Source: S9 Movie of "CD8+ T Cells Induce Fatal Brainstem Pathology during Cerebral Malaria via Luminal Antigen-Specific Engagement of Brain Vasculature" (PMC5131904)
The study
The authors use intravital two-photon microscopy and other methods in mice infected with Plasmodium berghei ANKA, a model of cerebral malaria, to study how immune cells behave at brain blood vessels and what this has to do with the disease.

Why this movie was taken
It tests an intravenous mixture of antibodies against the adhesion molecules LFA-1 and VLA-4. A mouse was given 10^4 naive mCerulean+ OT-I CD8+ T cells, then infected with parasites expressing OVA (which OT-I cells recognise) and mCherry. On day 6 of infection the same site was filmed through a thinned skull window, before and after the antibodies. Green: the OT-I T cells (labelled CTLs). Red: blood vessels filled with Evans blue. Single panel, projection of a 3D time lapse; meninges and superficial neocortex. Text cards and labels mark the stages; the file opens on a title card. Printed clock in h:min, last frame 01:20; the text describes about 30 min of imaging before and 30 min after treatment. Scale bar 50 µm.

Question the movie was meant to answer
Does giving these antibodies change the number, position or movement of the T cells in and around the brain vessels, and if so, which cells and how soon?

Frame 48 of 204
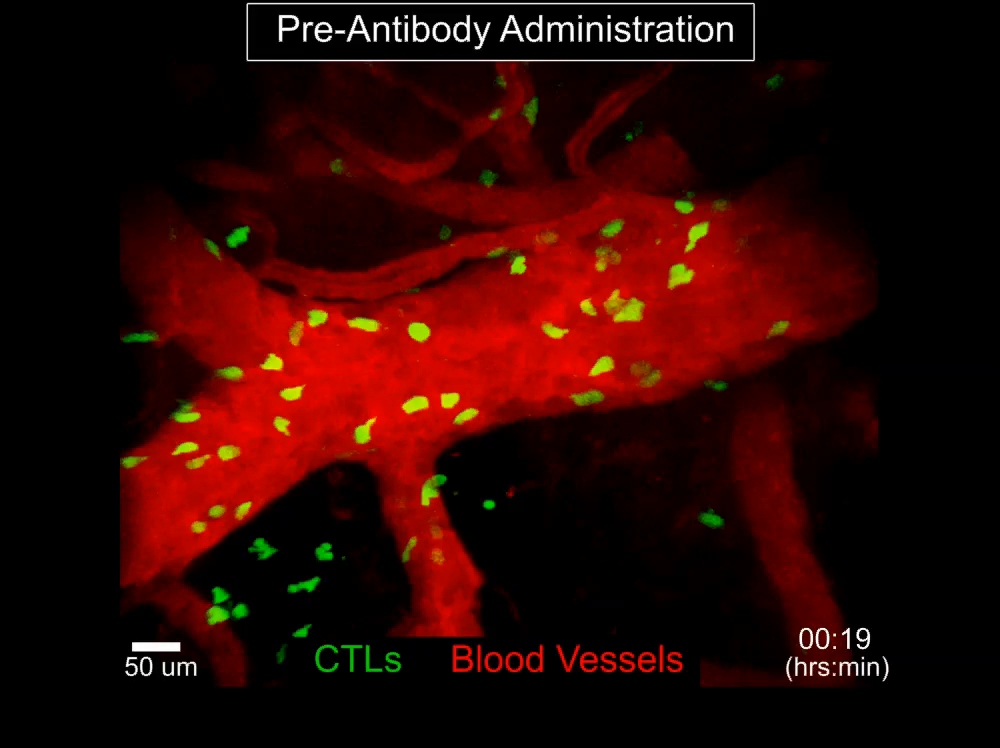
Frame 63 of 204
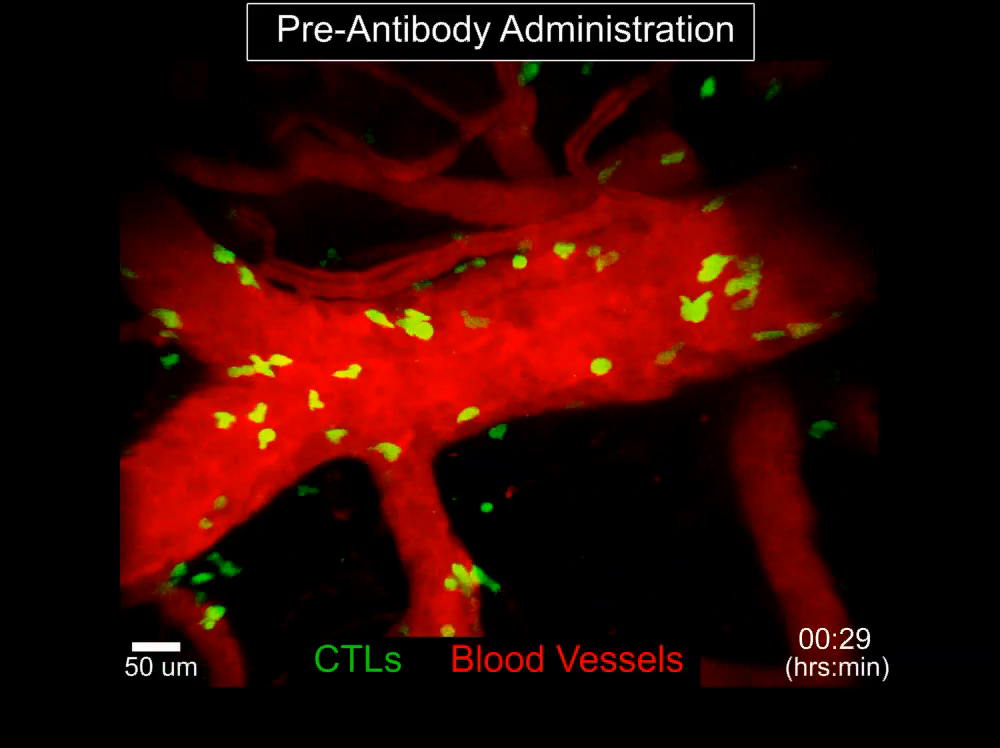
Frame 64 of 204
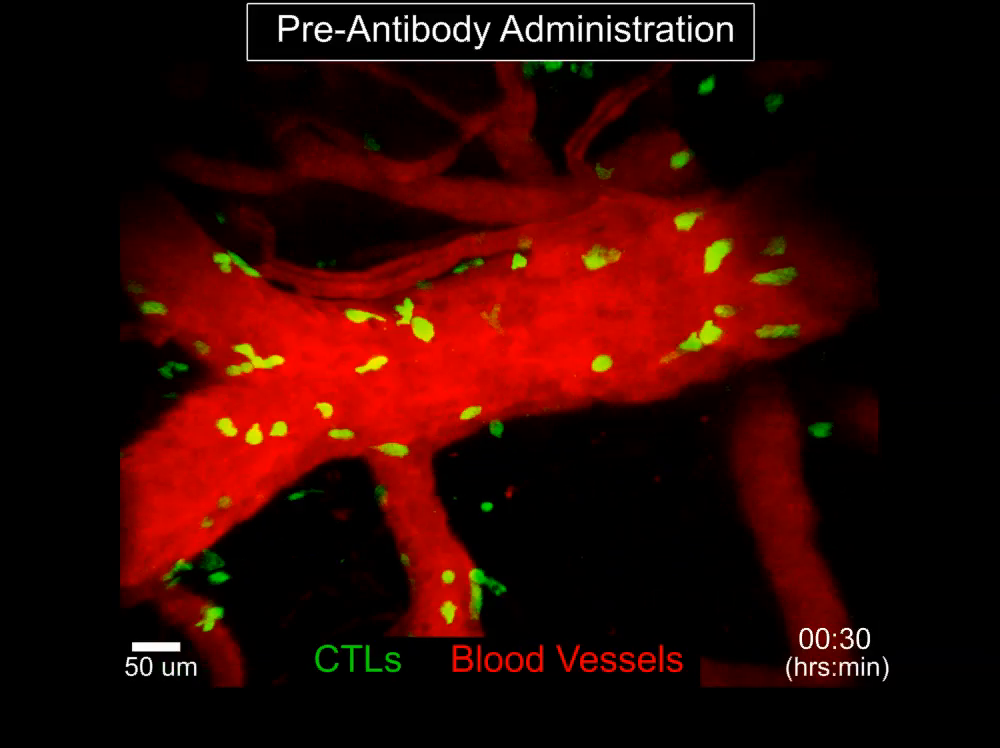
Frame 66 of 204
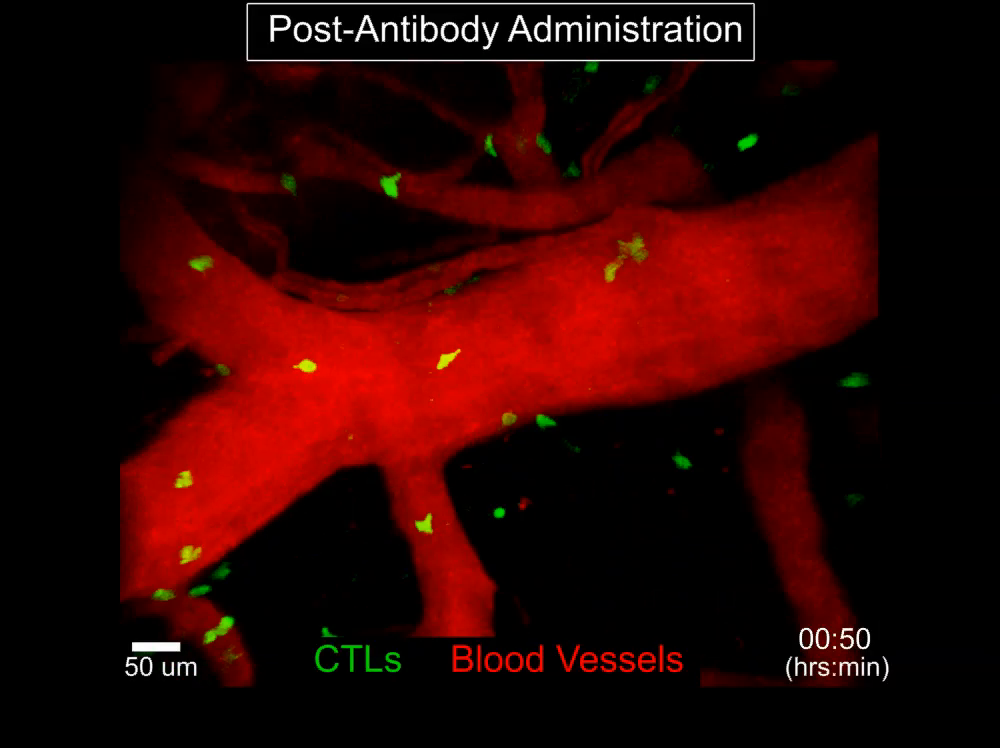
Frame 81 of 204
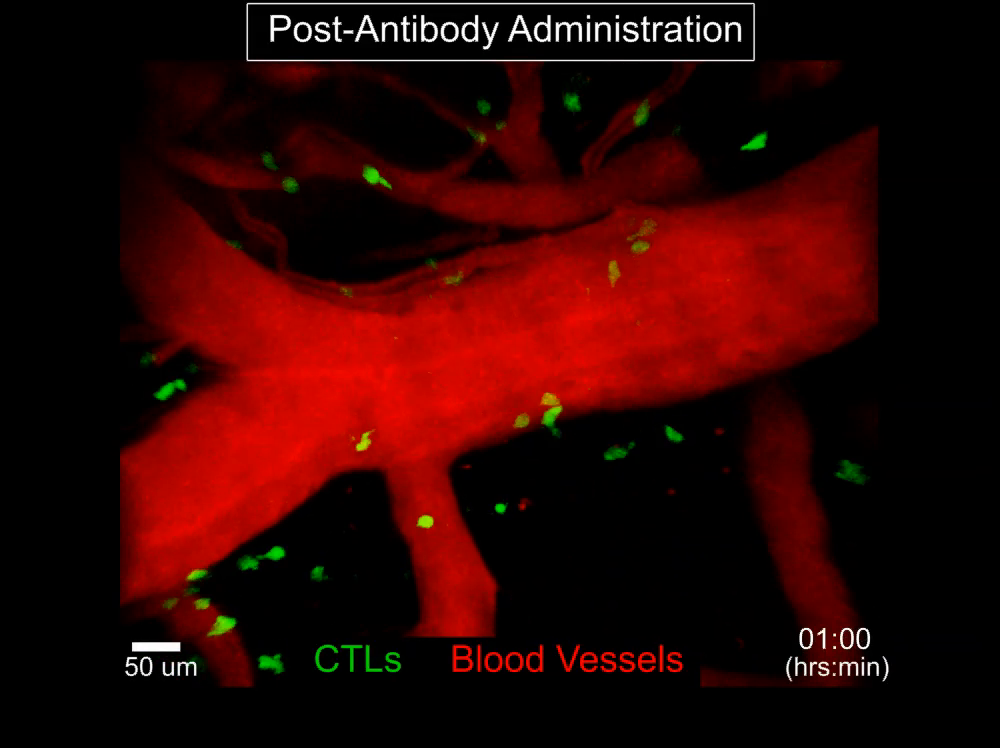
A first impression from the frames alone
Blockade appears to release long-anchored as well as crawling vein CTLs, while off-dye CTLs persist. Frames: roughly 40 CTLs overlie the broad vein at 00:30 and about 9 at 00:50, after a steady 30 min. The isolated oval cell, in place for the whole baseline, is gone. Off-dye CTLs keep about the same number. Established: LFA-1 and VLA-4 bind endothelial ICAM-1 and VCAM-1. Inference: even half-hour arrest, possibly antigen-driven, needs continuing integrin binding under flow, so TCR contact alone would not hold a cell. Detachment is not shown and depth shifted.

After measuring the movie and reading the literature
Integrin antibodies also clear most long-parked T cells
In one mouse with cerebral malaria, four of five T cells that had sat still over a brain vein for the whole half hour of filming were gone, along with most crawling ones, when filming resumed after antibodies against two adhesion molecules, while T cells outside the vessels were on average as many as before.

The question is whether adhesion blockade removes only crawling T cells from inflamed brain veins, or also long-parked ones. The decisive tests are missing: injection was not filmed, and no isotype or single-antibody movie and no luminal label are available.

The counts hold. Over dye-filled vessels there were about 48 cells in baseline and 45-51 in its last five frames, then 6-9 in the first five frames after the gap and 3-4 at the end. Off-dye cells averaged 19.8 before and 19.6 after, although the last baseline frame alone had 33 and the next 18. A fixed green speck kept its peak brightness.

The first reader relied on one oval cell. It does stay through all 31 baseline frames, but a single cell could walk off in 20 unfilmed minutes. I found five such full-baseline cells over the vein; four, including the oval one, are gone at 00:50, and a dim fifth site stays occupied. Of sites held for ten minutes, 8 of 10 were occupied 20 minutes later within baseline, against 1 of 10 across the antibody gap (p = 0.005 in one animal). Dropping two doubtful sites leaves 6 of 8 against 1 of 8.

The untreated S5 control is mixed: 14/22, 11/17 and 7/18 sites stayed occupied, with chance near 0.3. Parked cells are therefore common without antibody, but turnover is real. Also against a complete effect, one cell over the branch stayed put for about 26 minutes under antibody. It and the dim cell may be abluminal; a projection cannot tell.

The paper already reports displacement of crawling and arresting luminal cells, extravascular sparing and no isotype effect (Fig 7). Its arrest times beyond 30 minutes serve antigen comparisons (S6 Fig). S5 Fig, clinical course under treatment, was not opened. The split by prior dwell is the only addition, and it fits a proposal that antigen on brain endothelium holds T cells by strengthening integrins (PMC10229608).

What is seen is absence: most parked cells were missing after the mixture. Detachment, antigen engagement and which integrin mattered are untested, and LFA-1 also supports T cell contacts, so the result does not show that TCR contact alone cannot hold a cell. Half an hour of arrest did not protect four of five cells. Continuous filming through injection, with single antibodies, isotype and a luminal label, would decide the rest.

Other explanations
1. The parked cells left by themselves in the unfilmed 20 min, about 10% as the full account. For: S5 sites turn over (25 of 57 lost), and the oval cell, touched by another, is slightly elongated in frame 64. Against: 8/10 retention over an equal gap in baseline, four lost together, and the crawling cells gone too. For any single cell it cannot be excluded. 
2. Depth, focus or gain change, about 5%. For: a shift of about 12 and 6 px, a changed vein outline, and a speck area drifting from about 90-107 to 74-96 px. Against: speck peak 204-211 before, 207-213 after; mean off-dye count flat; on-dye image area 32.5% and 32.1%. 
3. Effects specific to these antibodies other than adhesion blockade (depletion, clumping, flow), about 10%. Isotype control (Fig 7C) argues against injection effects only. 
4. Extravasation, under 5%: mean off-dye number did not rise. 
5. The oval cell was rounded for division: possible (S10 shows a round luminal cell dividing), but no division in 30 min, and it would not explain the other three.

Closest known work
Nearest: PMC5131904 (source, opened): same displacement, isotype control and extravascular sparing, but crawling and parked cells pooled. Left as new: only the split by prior dwell, 4 of 5 cells and 9 of 10 sites in one movie. 
PMC10229608 (opened at passages): in vitro, antigen on brain endothelium stops naive OT-I cells detaching and crawling, probably by inside-out integrin activation in the authors' view; it anticipates the mechanism, but the passages read add no blocking antibody to already arrested cells. 
PMC4102563 (opened at search words): leukocyte imaging in the same malaria model; LFA-1 matched only in references to 1991 late anti-LFA-1 protection. 
PMC4643016 (opened by search words, no match): perivascular CD8 arrest. 
PMC6700124 and PMC3818079 (search abstracts only, not opened): alpha4 blockade reduces leukocyte contacts in brain vessels; chemerin15 detaches adherent neutrophils.

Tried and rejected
Automated tracks over 10 frames included caption fragments near y = 633; discarded, and counts redone with captions masked. Red-channel texture, as a sign of unlabelled leukocytes leaving, fell slightly (0.051-0.059 to 0.042-0.047) but was already 0.044 in frame 64, so no claim. Sites 272,361 and 203,525 may be successive occupants and are not among the verified cells. Crawling cells were not counted as a separate class, so 'as completely as crawling cells' was dropped. Tracker steps (median 6.0 px before, 3.4 after) are not compared as speeds: too few on-dye cells after, and linking errors in crowded frames before. Whether the late branch cell is luminal cannot be decided from a projection.

